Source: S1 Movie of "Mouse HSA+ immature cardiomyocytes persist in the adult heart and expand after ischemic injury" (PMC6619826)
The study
The authors sort cells from mouse hearts at fetal, postnatal and adult stages by their surface proteins, and compare the gene expression and behaviour of the sorted groups. One surface protein they use is HSA (heat stable antigen, also called CD24). They compare heart muscle cells (cardiomyocytes) that carry HSA with those that carry another surface protein, Caveolin-3.

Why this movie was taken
It is part of the culture tests of purified HSA+ cardiomyocytes. Cells were isolated from embryonic day 15.5 (E15.5) mouse hearts, sorted as HSA+ and Caveolin-3-negative, and plated on a collagen coating in medium with 20% serum. Single greyscale panel, apparently transmitted light, with no fluorescent marker; the exact contrast method is not stated. Methods give a 20x objective, 37°C culture and one image every 15 min. The printed clock (hour:minute) runs from 00:00 to 40:00 over 161 frames, which fits that interval. Scale bar 20 µm according to the movie caption.

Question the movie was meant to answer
What do sorted E15.5 HSA+ cardiomyocytes do over time in culture, in shape, position and number?

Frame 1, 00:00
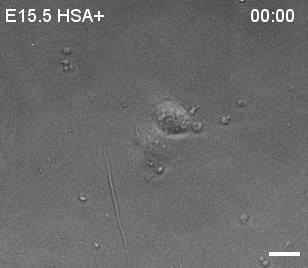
A heart muscle cell from an E15.5 mouse fetus has to contract and, at this age, can still divide. In the fetal ventricle, cardiomyocytes are held to their neighbours by cadherin junctions and to matrix by integrins, and they grow the heart mainly by increasing in number; in the first week or so after birth mouse cardiomyocytes stop dividing, nearly all after becoming binucleate (PMC4467976). HSA (CD24) is a lipid-anchored surface glycoprotein, while Caveolin-3 belongs to the muscle caveolae and T-tubule membranes that develop with maturation, so HSA+ Caveolin-3-negative cells are plausibly the less mature pool. Sorting strips away the neighbours, leaving collagen for integrins to grip and 20% serum as a strong growth and motility stimulus. The movie asks whether such a cell stays put, spreads, migrates or divides.

At the start, two adjoining cells have probably already attached. One has a thick, granular body, roughly 25 µm across; a sharp border separates it from a flatter sheet with granules of its own, which looks more like a second, well-spread cell than a lamella, though one frame cannot exclude two lobes of one cell. A thin, straight fibre at least 75 µm long lies free of them, roughly 20 µm away, perhaps a matrix strand. The small scattered particles are probably debris from dissociation. Sarcomeres are not resolved, and beating would be missed at 15-minute intervals.

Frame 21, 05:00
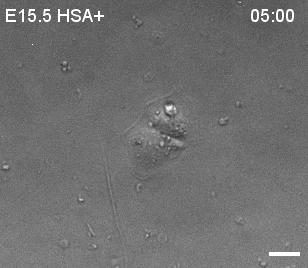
The cells are spreading on collagen while staying attached to each other, and they barely travel. The flatter sheet declares itself as a second cell within the first hour: by 01:00 it is a distinct, raised granular body with its own thin margin, separated from the first by a sharp, persistent boundary. Two lobes of a single cell are not fully excluded. That boundary was already there at the start and neither body rounds up, so this is probably an existing pair, not a division; whether they are sisters or neighbours that met is unknown.

By 05:00 faint, thin margins reach several micrometres beyond the granular bodies, consistent with actin-driven lamellae anchoring through integrins. Cadherin contacts could be holding the pair together, but no junction is resolved. Granules gather along the shared border. The refractile body now on the first cell came from outside: a crenated particle floats nearby at 04:30, lies just beyond the cell's edge at 04:45 and is on the cell at 05:00, so it is probably debris or a shrivelled blood cell that has stuck to the surface, not a vacuole or bleb. Neither cell shows clear signs of dying.

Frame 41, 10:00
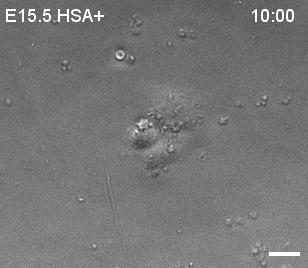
The pair stays together and keeps flattening for about four hours, then the lower cell divides abruptly. The upper cell extends a thin, faintly granular sheet away from its partner while its coarse granules stay near the shared border, as expected if actin-driven lamellae advance ahead of a thicker, organelle-rich centre. The refractile particle that settled on it shifts to that border by 05:30 and becomes part of a lumpy cluster there, as adhering material would.

By 09:15 granules ring a smoother central area in the lower cell, perhaps the region of the nucleus or spindle, and the cell is still flat and single at 09:30. By 09:45 it has become two thick, compact lobes separated by a deep oblique cleft, and both are still there at 10:00, already a little lower. This fits cytokinesis, in which an actomyosin ring pinches the cell. Any mitotic rounding must have been brief or slight, since contraction and cleavage fall within a single 15-minute interval. Chromosomes are not resolved, and local contraction could look similar for a frame or two, so lasting, respreading daughters would settle it.

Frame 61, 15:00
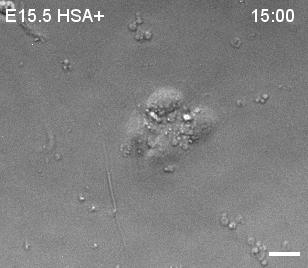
The pair has become four cells through two divisions about an hour and a quarter apart. The two lobes that appeared at 09:45 last and respread, which supports reading that event as cytokinesis. The upper cell follows: its thin sheet is still out at 10:30, by 10:45 it has drawn in to a thick, compact body, consistent with mitotic rounding, and by 11:00 two bodies stand apart with a clear gap between them. From 11:15 they respread until they meet again along a sharp boundary. Chromosomes are not resolved, but cleavage followed by two lasting bodies fits division better than local contraction. Each round seems to give separate daughters rather than one binucleate cell, though final abscission cannot be seen. Such close timing suggests the pair were sisters, but serum could also have aligned them.

From 12:30 the four daughters flatten outward, with smooth margins facing free collagen and granules collected toward the centre. They shift around one another without dispersing, probably held by cadherin contacts; embryonic cardiomyocytes are reported to keep their intercellular contacts while they disassemble myofibrils and stop contracting to divide (PMC4467976). Here sarcomeres remain unresolved.

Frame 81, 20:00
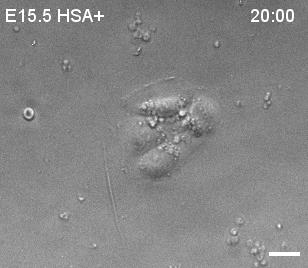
The four daughters stop dividing for now and spread, each anchoring to collagen on its free side while staying in contact with the others. None rounds up or splits over these five hours, as expected for cells in the interphase after mitosis. The upper cell's body narrows into a thick spindle by 15:45 and holds that form for over four hours, too long and too elongated for mitotic rounding; tension between matrix adhesions and neighbours is a likelier cause.

The lowest cell lies stretched toward the right-hand cell from 15:15 to about 16:45, then draws in that inner end and is a compact oval by 17:30; by 20:00 its centre lies roughly 6 to 8 µm farther out, as if adhesions on its free side were winning over those to its relatives. Thin margins appear intermittently, and by 20:00 a fine arc lies about 10 µm beyond the upper cell, probably the edge of a broad actin-driven lamella. Granules stay on the inner sides, so the group spreads outward with little net travel. Cadherin contacts could balance the opposing pulls, though junctions are unresolved. The refractile clumps keep moving along cell borders, again favouring adhering material over fixed vacuoles.

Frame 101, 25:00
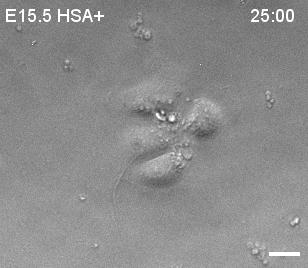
The four daughters stay in interphase and keep spreading while remaining grouped: none rounds up or divides, about 14 hours after the second division. The upper cell loses its spindle form from about 22:30, and by 25:00 its body is a broad, low dome about 10 µm farther from the group's centre. Its tension has probably eased as new integrin adhesions spread the load, though slight defocus may exaggerate the flattening. The right-hand cell instead spreads until about 22:30 and then becomes more compact and raised, so the four are not changing in step.

The lowest cells now seem to pull on the long fibre that has lain free beside the group since the start. At 21:15–21:30 its upper end bends roughly 10 to 15 µm toward the lowest cell, and by 21:45 it is almost straight again; between 24:45 and 25:00 it bends in once more, to the deepening groove between the two lower cells. Its far part hardly moves. A thin lamella catching an elastic matrix strand, pulling and letting go would explain this, although no adhesion is resolved and currents in the medium could contribute. The cells' inner ends still converge, so contact probably persists, but junctions remain unresolved.

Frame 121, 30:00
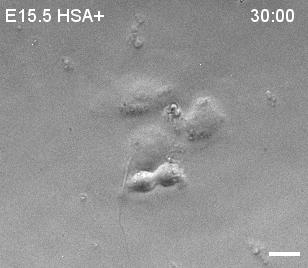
One of the four daughters, the lowest, leaves interphase and enters what is very probably its own division. From about 26:00 it is a blunt, raised oval, and it is still single, though thicker, at 29:45; by 30:00 it has become a thick dumbbell about 37 µm long, with a waist across its long axis. This fits late anaphase or cytokinesis, with an actomyosin ring narrowing the cell between two chromosome sets, although neither is resolved and the lobes are still joined. The cell stays elongated throughout, so it cleaves without a visible spherical stage. If it was born in the 09:45 division, its cycle took about 20 hours, so a fetal HSA+ cell can re-enter mitosis in culture. Its three relatives remain spread and undivided, so any earlier synchrony has loosened.

The fibre springs back by 25:15, is drawn in again at 25:45 and from about 26:00 lies against this cell's outer end. It stays there through the dumbbell stage and runs on well beyond the compact cell, as expected of a matrix strand held by the cell rather than a retraction fibre made by it.

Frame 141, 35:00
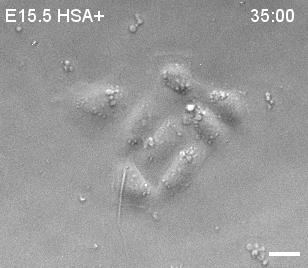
The whole family completes a second round of division: four cells become eight within about five hours. The dumbbell separates by 30:15 into two bodies that persist and flatten, confirming cytokinesis. The middle cell draws up into a thick, waisted arch at 31:00 and is two bodies by 31:15. The upper cell thickens at 31:30, is pinched and ragged at 31:45, and is two separate daughters by 32:00. The right-hand cell is last, still one broad body at 34:15, ragged and cleaving at 34:30, and two parallel bodies by 34:45. Each cell thus goes from a single body to two within about half an hour, and its furrow is caught only once or so, but all the daughters last.

Intervals of roughly 20–23.5 hours suggest all four keep cycling, probably sustained by serum. The lower two cells, sisters from the first round, divide about an hour apart and the upper two almost three hours apart; divisions once spread over an hour and a quarter now take four and a half, as expected if shared timing decays with each generation. The upper daughters now lie about 55 µm apart, so respreading lamellae and traction are probably opening the group, although some thin contacts may remain. Refractile granules look more prominent, perhaps lipid droplets or vacuoles, but focus also sharpened. The fibre stays beside the outer lowest daughter, outlasting the division.

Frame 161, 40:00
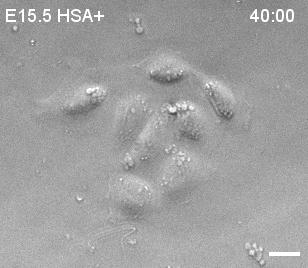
The eight granddaughters are back in interphase: none rounds up or divides, and all eight bodies persist, which supports counting the second round as complete. They respread with little travel. The upper-left cell moves about 9 µm outward behind a tapered process, and the lowest broadens into a low dome, probably as lamellae form fresh integrin adhesions on free collagen. A thin bridge still links the top cell to its right-hand neighbour, so the family loosens without fully dispersing; whether it carries cadherin is unresolved.

The fibre lies straight along the lowest cell at 35:45, but by 36:00 its upper half has swung outward around a kink at the cell's edge, and by 36:30 it is folded into a hook that stays just outside the cell. So fast a swing suggests that the cell lost its hold on the upper end, and its failure to be reabsorbed fits a loose extracellular fibre. A refractile sphere slides between the inner cells and part of the way back, suggesting adhering material or a mobile vacuole.

Over 40 hours this probable pair became eight viable cells, showing repeated division, though the movie alone cannot confirm cardiomyocyte identity.

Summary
Fetal heart muscle cells must contract, yet can still divide. Without tissue neighbours, the sorted cells probably rely on integrin adhesion to collagen and on serum growth signals. What is probably an adjoining pair (00:00) flattened, then divided at about 09:45 and 11:00, giving four daughters. These spent about 19 hours in apparent interphase, spreading outward while granules stayed mostly on their inner sides. A second round followed: the lowest cell pinched into a dumbbell at 30:00, and the other three cleaved at about 31:00, 31:45 and 34:30. Eight respreading cells remained at 40:00, in a loose group with bodies spanning about 110 µm. Each cell thus alternated between hours of spreading and a brief thickening with cleavage, often within half an hour, as expected when adhesion and actomyosin are remodelled for mitosis.

A long fibre, present apart from the cells at 00:00, was repeatedly bent toward them from 21:15, lay against the lowest cell from 26:00, and swung free and folded at 36:00–36:30. It is probably a matrix strand that they pulled.

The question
The cells proliferate: probably two become four (09:45–11:00) and then eight (30:00–34:45), with no death seen. The 30:00 dumbbell is the clearest division, and 20:00 and 40:00 show the lasting daughters. In shape, they flatten between divisions and become compact to divide, with little or no spherical stage, and some form tapered processes by 40:00. In position, they spread outward modestly without migrating away. The movie answers clearly for this one group, and only partly for HSA+ cells in general. The starting count is slightly uncertain, cleavage is caught in only a frame or so per cell, and there is no cardiomyocyte marker, resolved beating or Caveolin-3+ comparison. A companion movie of another E15.5 HSA+ cell shows repeated twitching, so the sorted pool does include contractile cells, but it does not identify these.

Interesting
1. Four cells divided within about five hours, after intervals of roughly 20–23.5 hours. The spread widened from 1¼ hours in the first round to 4½ in the second, and the lower sisters stayed closest, about an hour apart. Shared ancestry or serum entrainment could explain this. The timing is well supported, the cause is not. Tracking many clones with a FUCCI cell-cycle reporter, against unrelated cells in the same dish, would separate them.

2. The fibre bent inward at 21:30, was almost straight again by 21:45, bent again at 25:00 and recovered by 25:15. Such pull and recoil suggests intermittent traction that could remodel matrix. I am moderately confident it moved through contact; medium flow could contribute. Traction-force microscopy, labelled collagen and myosin inhibition would test this.

3. Granules lay mostly on the cells' inner sides at 20:00 and 40:00, suggesting polarity set by contact with relatives or by outward lamellae. The pattern is fairly clear; its cause and the granules' identity are guesses, and at least one refractile body (05:00) arrived from the medium. Lipid, lysosome and N-cadherin labelling, with cadherin blocking, would help, as would a cardiac troponin reporter to confirm cell identity.

